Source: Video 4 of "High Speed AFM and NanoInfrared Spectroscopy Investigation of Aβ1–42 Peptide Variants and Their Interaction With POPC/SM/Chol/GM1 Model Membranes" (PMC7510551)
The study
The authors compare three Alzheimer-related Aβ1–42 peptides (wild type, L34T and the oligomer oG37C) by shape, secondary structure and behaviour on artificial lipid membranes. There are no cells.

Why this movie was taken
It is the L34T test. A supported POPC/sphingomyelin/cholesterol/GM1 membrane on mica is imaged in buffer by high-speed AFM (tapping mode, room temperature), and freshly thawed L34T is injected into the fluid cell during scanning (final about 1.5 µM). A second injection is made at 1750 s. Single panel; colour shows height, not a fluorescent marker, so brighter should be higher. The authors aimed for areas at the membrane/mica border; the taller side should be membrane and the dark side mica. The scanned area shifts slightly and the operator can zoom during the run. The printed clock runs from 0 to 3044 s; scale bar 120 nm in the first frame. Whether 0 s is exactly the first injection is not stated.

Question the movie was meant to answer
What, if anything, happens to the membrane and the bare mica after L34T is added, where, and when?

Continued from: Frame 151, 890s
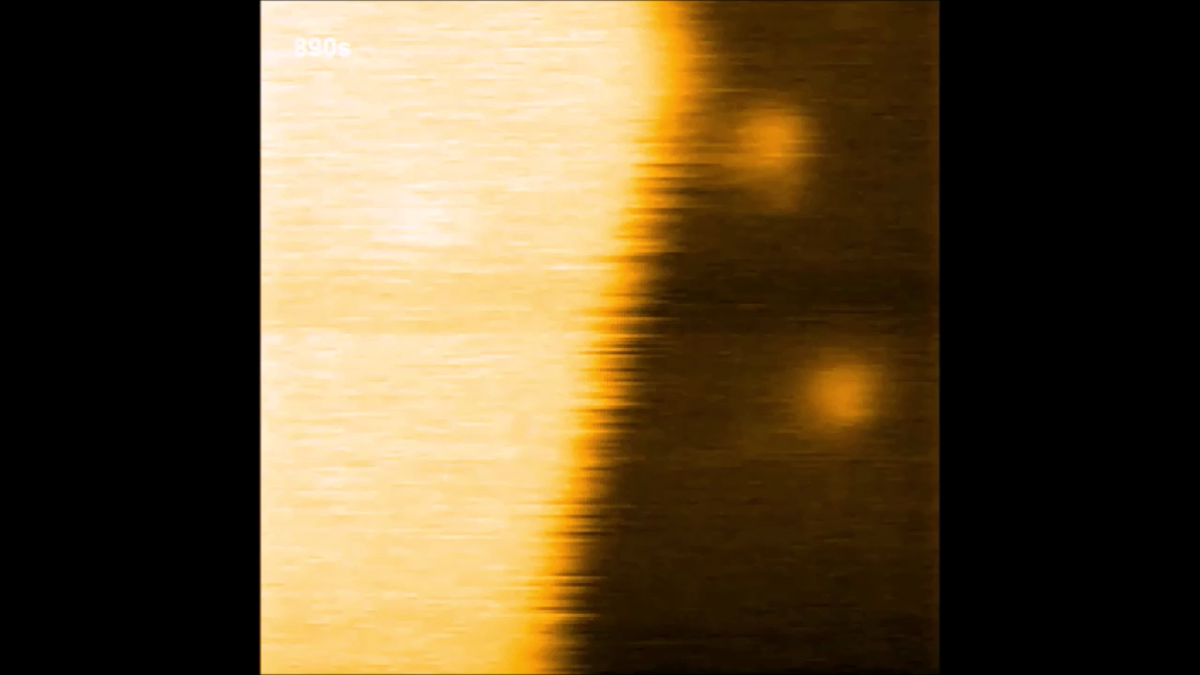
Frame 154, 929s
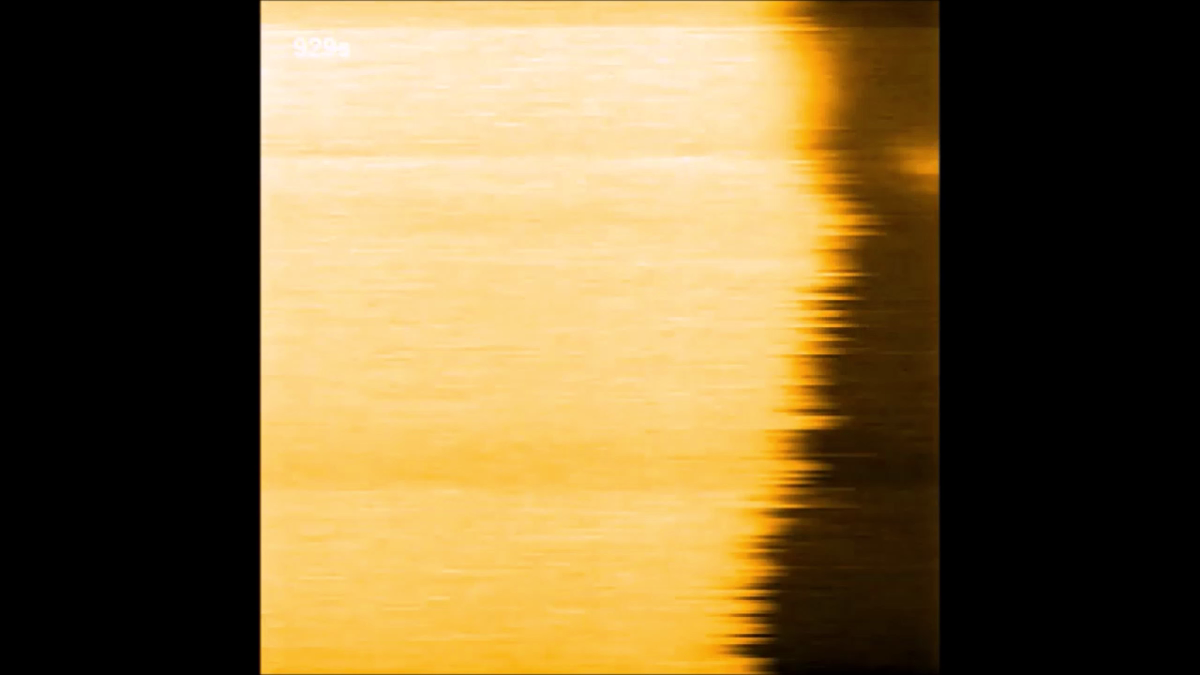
The bilayer probably has not grown over the mica; the scanned area has moved farther onto the lipid. At 929 s a particle at the view's margin, most likely the upper attached one, lies about as far from the border as before, so particle and border shifted together, leaving the lower particle out of view. Between these views, the surface at 916 s has no border to compare and its height scale seems reset, so its raised corner feature cannot be identified.

Below the particle, the lipid edge does reach farther out than at 890 s, as a shallow bulge. Fluid lipid could spread into such a lobe, but lateral drift while the scanner settled would give much the same shape. It must persist.

Newly exposed lipid is again free of holes. The broad raised spot of 890 s is not found where it should reappear, so any L34T cluster there was transient or mobile, weakening my case for stable binding. The upper particle's lobe cannot be checked at the margin.

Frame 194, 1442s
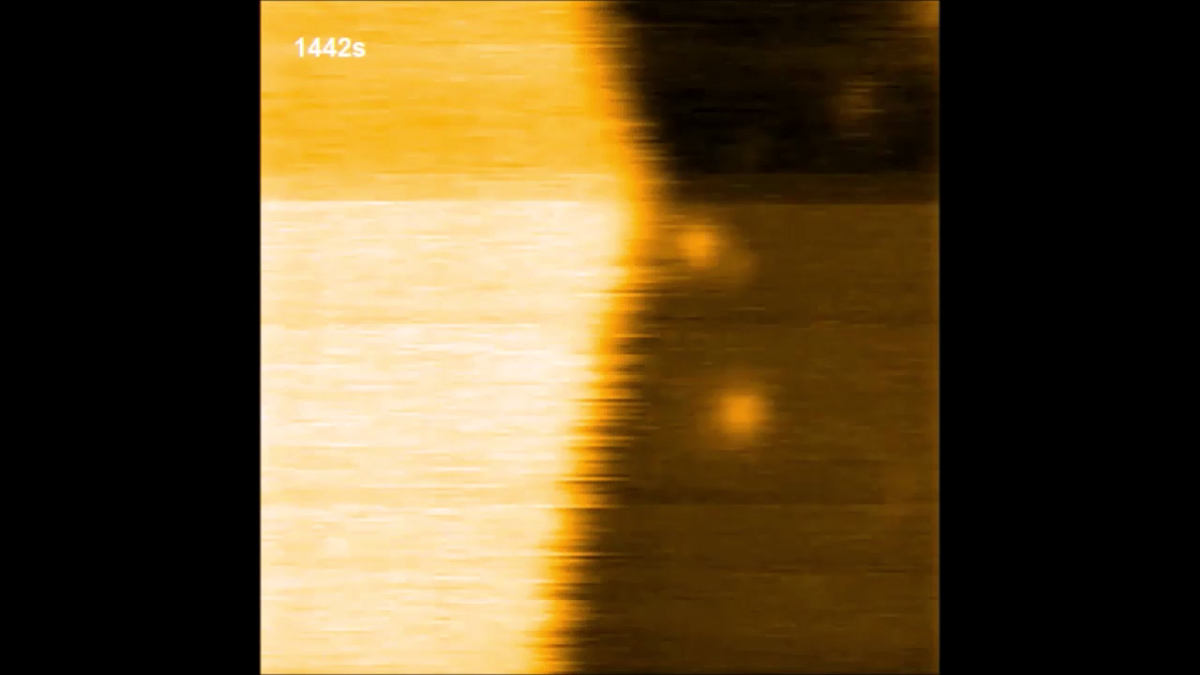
The bilayer keeps its border through more than 23 minutes of L34T exposure, with neither dissolution nor spreading. From 954 to 1442 s the two particles hold the same relative spacing and serve as landmarks. The lipid edge stays about 50 nm from the upper and 127 nm from the lower one, slightly nearer than at 736 to 865 s, and its blunt corner stays just above the upper particle. This rules out progressive retreat here, and the shallow bulge at 929 s was probably scan distortion.

The clearest activity is on the lipid. Raised spots appear at 967, 980 and 993 s, two at 1006 s, a larger one at 1018 s and one right at the rim beside the corner at 1044 s, with more near the rim at 1172 and 1185 s. They change place between scans, whether as one moving particle or several, and leave no hole. Clear spots become rare after 1212 s, so they do not accumulate.

Faint satellites likewise come and go beside the two mica particles, especially from 954 to 1121 s, and beside the upper one at 1442 s. Peptide or lipid clusters may be docking weakly and detaching. Unseen headgroup binding remains possible, but no new deposit is seen to arrive and stay, and no fibres form.

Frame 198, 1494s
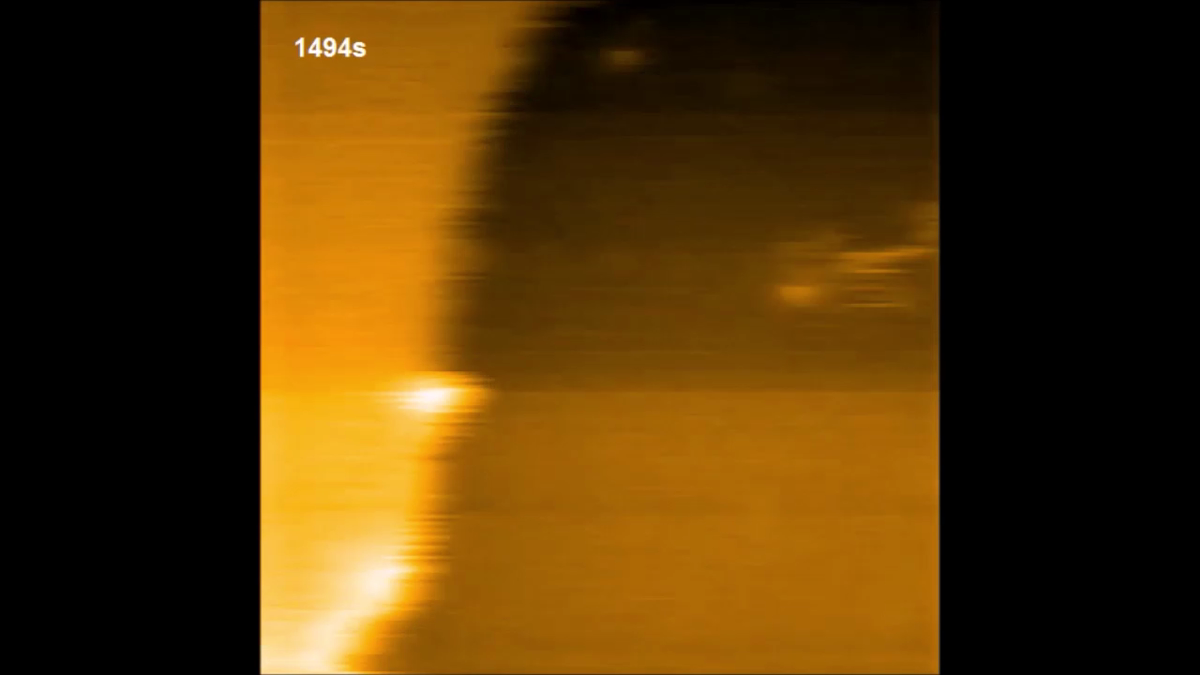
The bilayer and its attached particles stay stable through 1481 s. The very different border at 1494 s is another part of the membrane, not a rapid response to L34T. Through 1481 s the two landmark particles keep their distances to each other and to the lipid edge, once a zoom-out of about a quarter by 1468 s is allowed for. The larger deposit this brings into view lies where the broad mica deposit of 237 to 557 s lay relative to the landmarks, so it is the same one, still attached after about 20 minutes. Faint satellites between and beside the landmarks at 1455 s are gone at 1468 s, which again fits weak docking.

By 1494 s neither landmark can be recognised. A tall mound and a lower raised band lie along the lipid edge, about as far apart along it as the border mound and second elevation last seen near 500 s. They are probably those two old structures returning to view, distorted while the scanner settled, rather than new peptide aggregates. Streaky material on the mica suggests loosely held particles disturbed by the tip.

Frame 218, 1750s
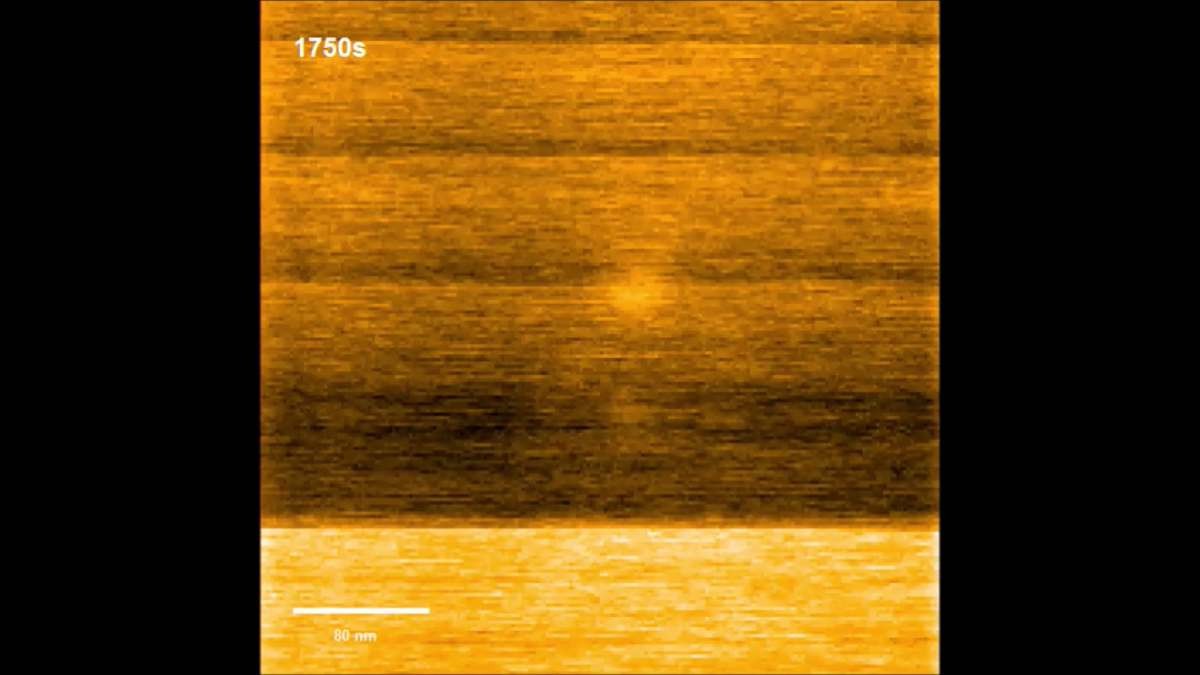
The bilayer remains stable through 1737 s, and after nearly 29 minutes L34T has neither opened it nor pushed its border back. The large mica deposit is recognisable at 1532 s and the landmark particles from 1545 s, and all three keep their mutual spacing to 1737 s. The lipid edge keeps its blunt corner beside the upper particle and lies slightly nearer the pair than at 1442 s, about 43 and 112 nm, though its blurred trace accounts for some of that. The border at 1494 s was therefore a displaced view.

Measured from the large deposit, the tall mound at 1532 s stands where the original border mound stood at 339 to 365 s, with the second elevation as a small bump farther along the rim. The mound dates from before the marked injection, so it has outlasted about 25 minutes with L34T; it then passes out of view, while the bump remains to the end. Only the faint material trailing from the large deposit changes shape between scans, probably loosely held peptide or lipid around a firmly stuck core.

At 1750 s, the time of the second injection, the border is missing and height jumps span whole scan lines. The scale bar now reads 80 nm and the fine grain suggests a narrow height range, so this is a changed view. The central low mound cannot be matched to any landmark and is not evidence of new L34T binding.

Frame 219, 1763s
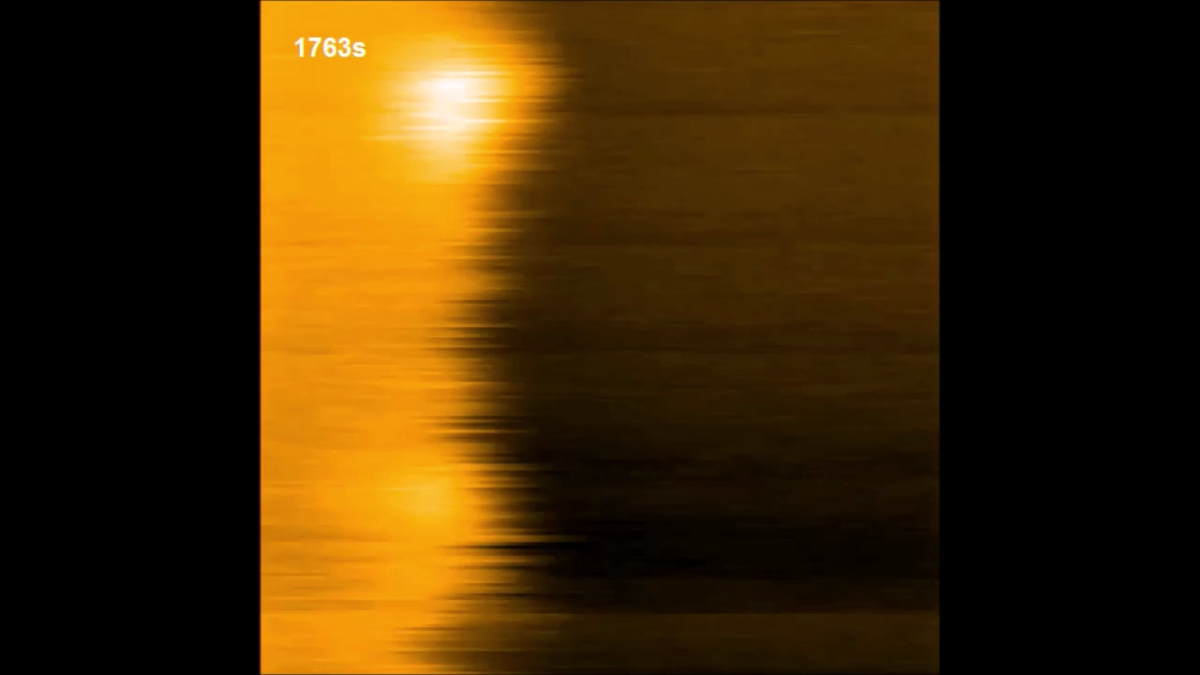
The bilayer is still a continuous sheet after the second injection of L34T, with its border facing mica free of visible deposits at 1763 s. The extra peptide has therefore not dissolved the membrane or coated the mica within about 13 s, although bulk mixing may be incomplete and single bound molecules would stay hidden.

A tall mound sits on the lipid just inside the border, and a lower, broader swelling lies farther along the same edge. Allowing for the zoom, their separation along the border is close to that of the original mound and second elevation, so they are probably those old structures rather than new aggregates. The mound would then be an unfused vesicle, piled-up lipid or other material that predates L34T. Without a mica landmark, and with the border distorted as the scanner settles, this stays an inference.

The ragged border could reflect mobile rim lipids, but poor step tracking after the disturbance is at least as likely. This view can serve as a provisional baseline for the higher dose, provided the mounds persist.

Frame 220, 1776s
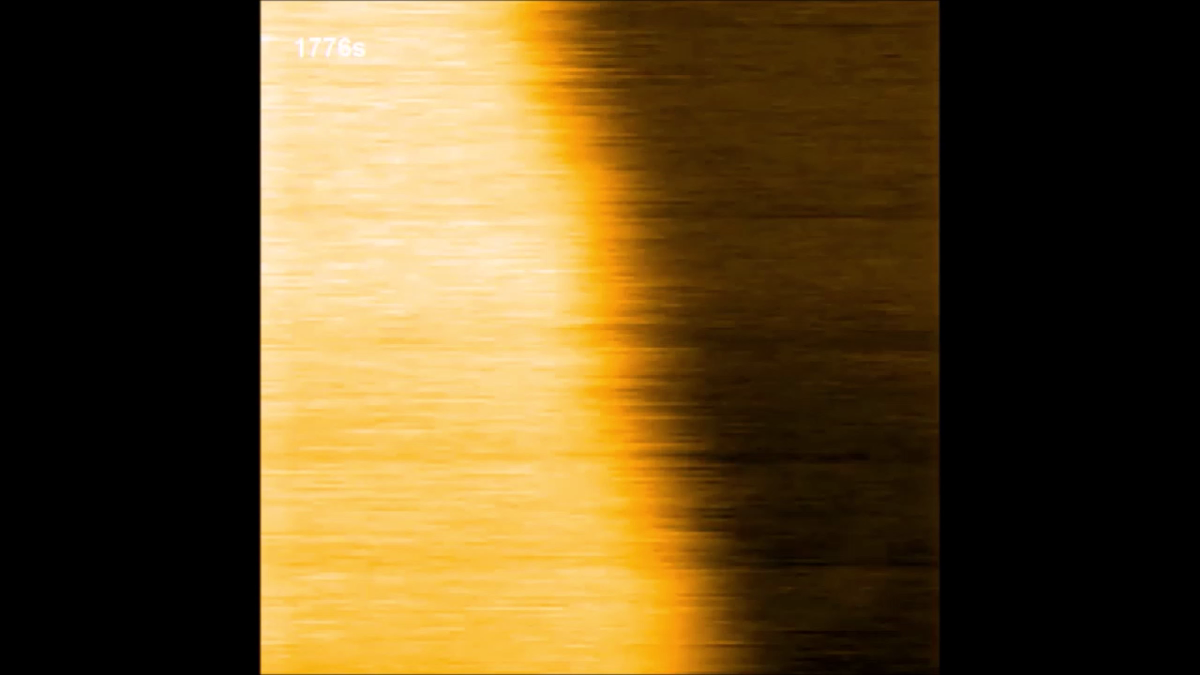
The bilayer probably has not spread over the mica or thickened with bound L34T; the scan seems to have moved to another stretch of its border. By 1776 s the edge runs at a different slant and both mounds are missing. Thirteen seconds of lipid flow would hardly remove two mounds and reshape the whole border while leaving no hole or debris, but without a mica landmark this stays an inference.

The lipid reads higher while the mica stays about as low as before. A peptide coat could in principle do that, but the tall mound no longer sets the top of the height range, so rescaling is likelier.

The lipid here is continuous and the mica bare, so the higher dose has caused no visible damage. The intermediate band along the edge could be loosely packed rim lipid, or simply the tip's blurred descent. Because the mounds did not persist, the 1763 s view cannot serve as the baseline I proposed.

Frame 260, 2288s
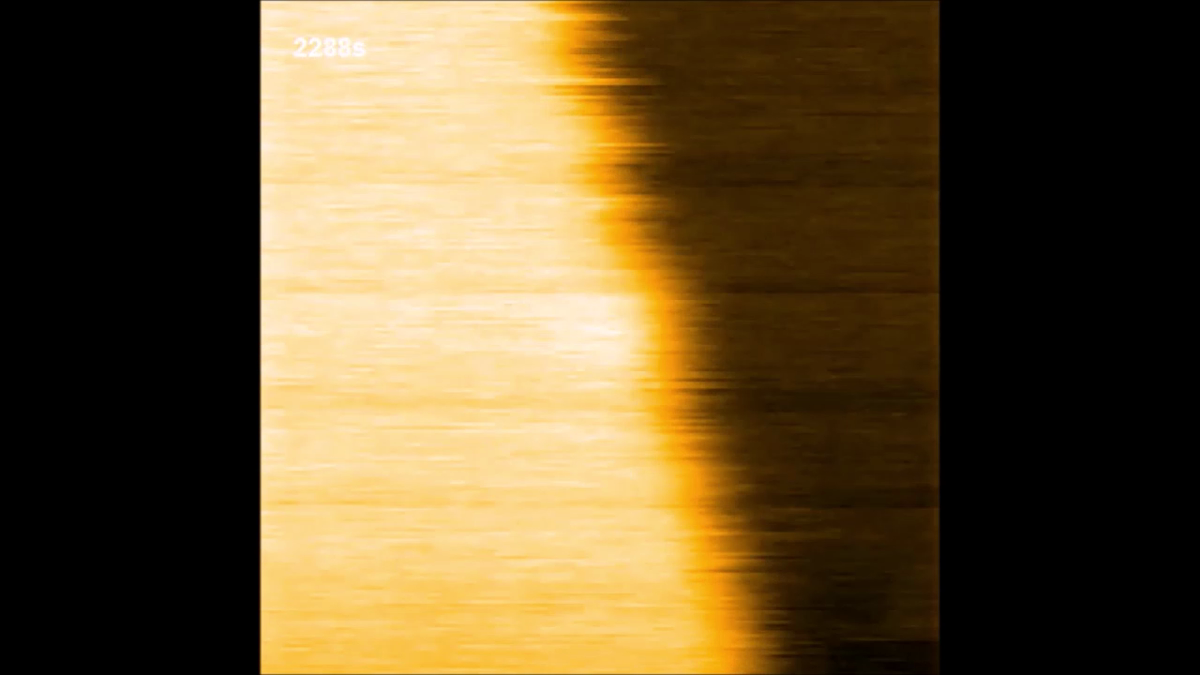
The bilayer also withstands the second L34T dose: nine minutes on, its border has neither retreated nor opened into holes. The upper landmark particle is back by 1789 s and both are in view from 1852 to 2096 s with constant spacing. The lipid edge, with its blunt corner, stays within about 10 nm of its usual distance from both. The slanted border at 2288 s, like that at 1776 s, is probably the stretch just above the corner, which supports a moved scan rather than spreading lipid. Abrupt height steps span lipid and mica together, so they are offsets, not thickening by bound peptide.

Small material remains the only plausible response. A faint mica deposit keeps its place relative to the upper particle from 1942 to 2032 s, whereas an appendage on the lower one disappears, suggesting firm and weak attachment respectively.

On the lipid, raised spots stand at the rim at 2122, 2198 to 2211 and 2263 to 2288 s. The middle one lies about as far from the corner as the old second border elevation, so it is probably that structure rather than new peptide. The other two sit on a slight bend in the border; they could be L34T gathering at the loosely packed rim or a lipid bump, and without landmarks their arrival cannot be dated. A broad faint patch farther in on the lipid at 2147 s is gone at the next scan.

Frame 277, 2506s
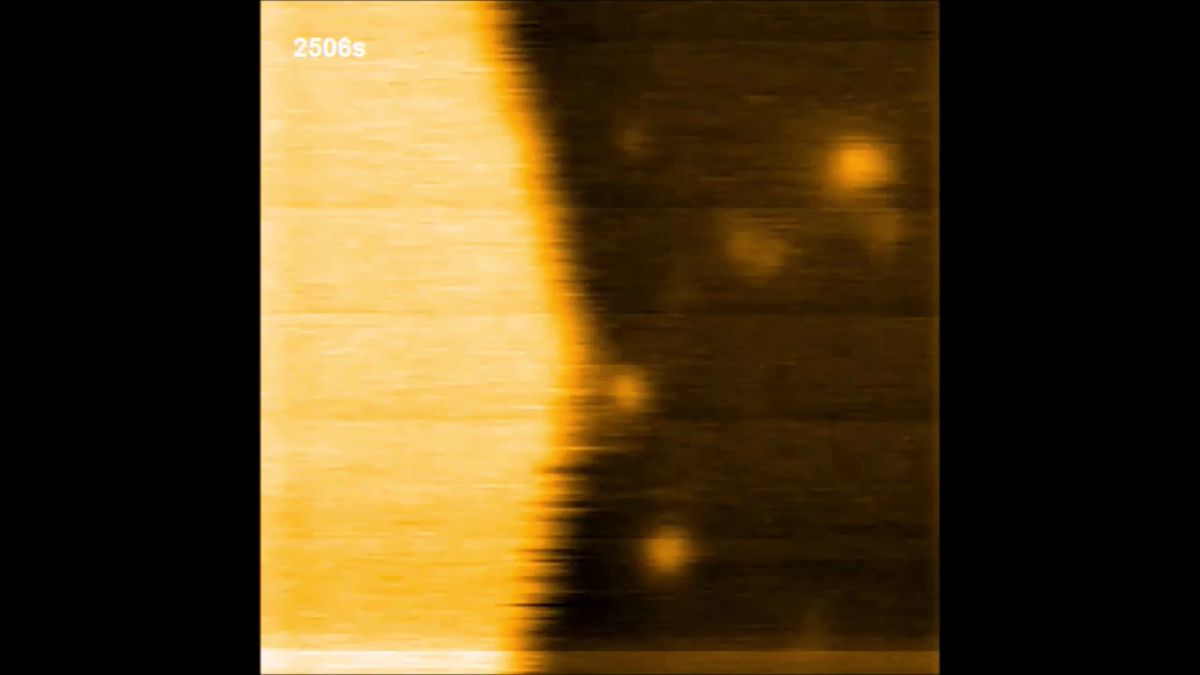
The bilayer remains intact more than twelve minutes after the second L34T dose, with no holes or clear loss of its border. The large mica deposit and upper particle are back by 2314 s, the lower particle fully by 2352 s, and all three keep their mutual spacing through 2506 s, so they remain firmly attached. Beside the lower particle the gap widens from about 100 to 108 nm, but the border's trace sharpens over the same scans and the gap is still smaller than at 2096 s, so this is not retreat.

Raised spots visit the flat lipid again: one near the rim at 2378 s, a broader one farther in at 2391 s, and one well inside at 2442 s. Each is gone at its place by the next scan without leaving a hole, as with the earlier visitors, so the second dose does not make them stay.

Deposits on the mica differ in how firmly they hold. A faint one beyond the lower particle stays in place from 2365 s, whereas material around the large deposit changes shape, and a smudge near the lower particle at 2403 s is gone by 2429 s. This fits loosely bound peptide or lipid clusters. A new faint spot near the border at 2506 s must persist to count.

The raised spot of 2288 s probably recurs: when the view widens at 2314 s, a low bump stands on the rim about 220 nm up the border from the upper particle. It changes little afterwards, so nothing shows L34T building up there.

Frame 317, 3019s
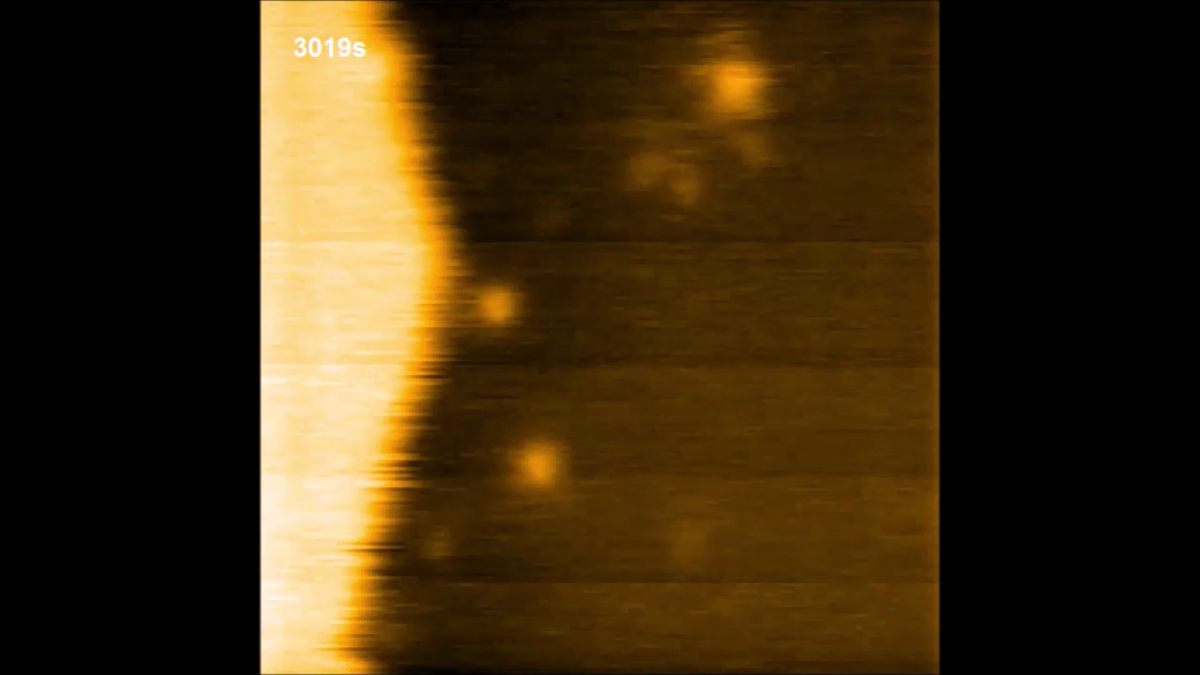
The bilayer still resists L34T 21 minutes after the second dose. Less lipid is in view at 3019 s only because the scan has drifted, carrying the landmark particles, large deposit and border together. The lipid remains free of holes. Beside the lower particle the edge is nearest at 2570 to 2596 s, about 105 nm, and farthest at 2993 s, about 139 nm, ending near 128 nm, with reversals between. That only brings it back to its distance of 700 to 1442 s, so the run as a whole shows no net loss of rim lipid. The small bump on the rim also stays about 220 nm up the border from the upper particle. Height steps span lipid and mica together, so they are offsets rather than bound peptide.

Particles still visit the lipid: raised spots stand beside the lower flank at 2557 and 2570 s, nearly in the same place, then at 2711 and 2724 s, and leave flat membrane behind.

On the mica, the faint deposit beyond the lower particle stays put, while the patch beside the large deposit changes outline, showing two lobes at 3019 s, as loosely packed peptide or lipid clusters might. Faint spots keep appearing near the border above the upper particle, most often from 2596 to 2762 s; one at 2685 s lies where the spot of 2506 s was, so a site can be revisited. A small lobe on the lower particle at 2762 s is gone by the next scan. No fibres are seen, though a thin headgroup-bound layer could be missed.

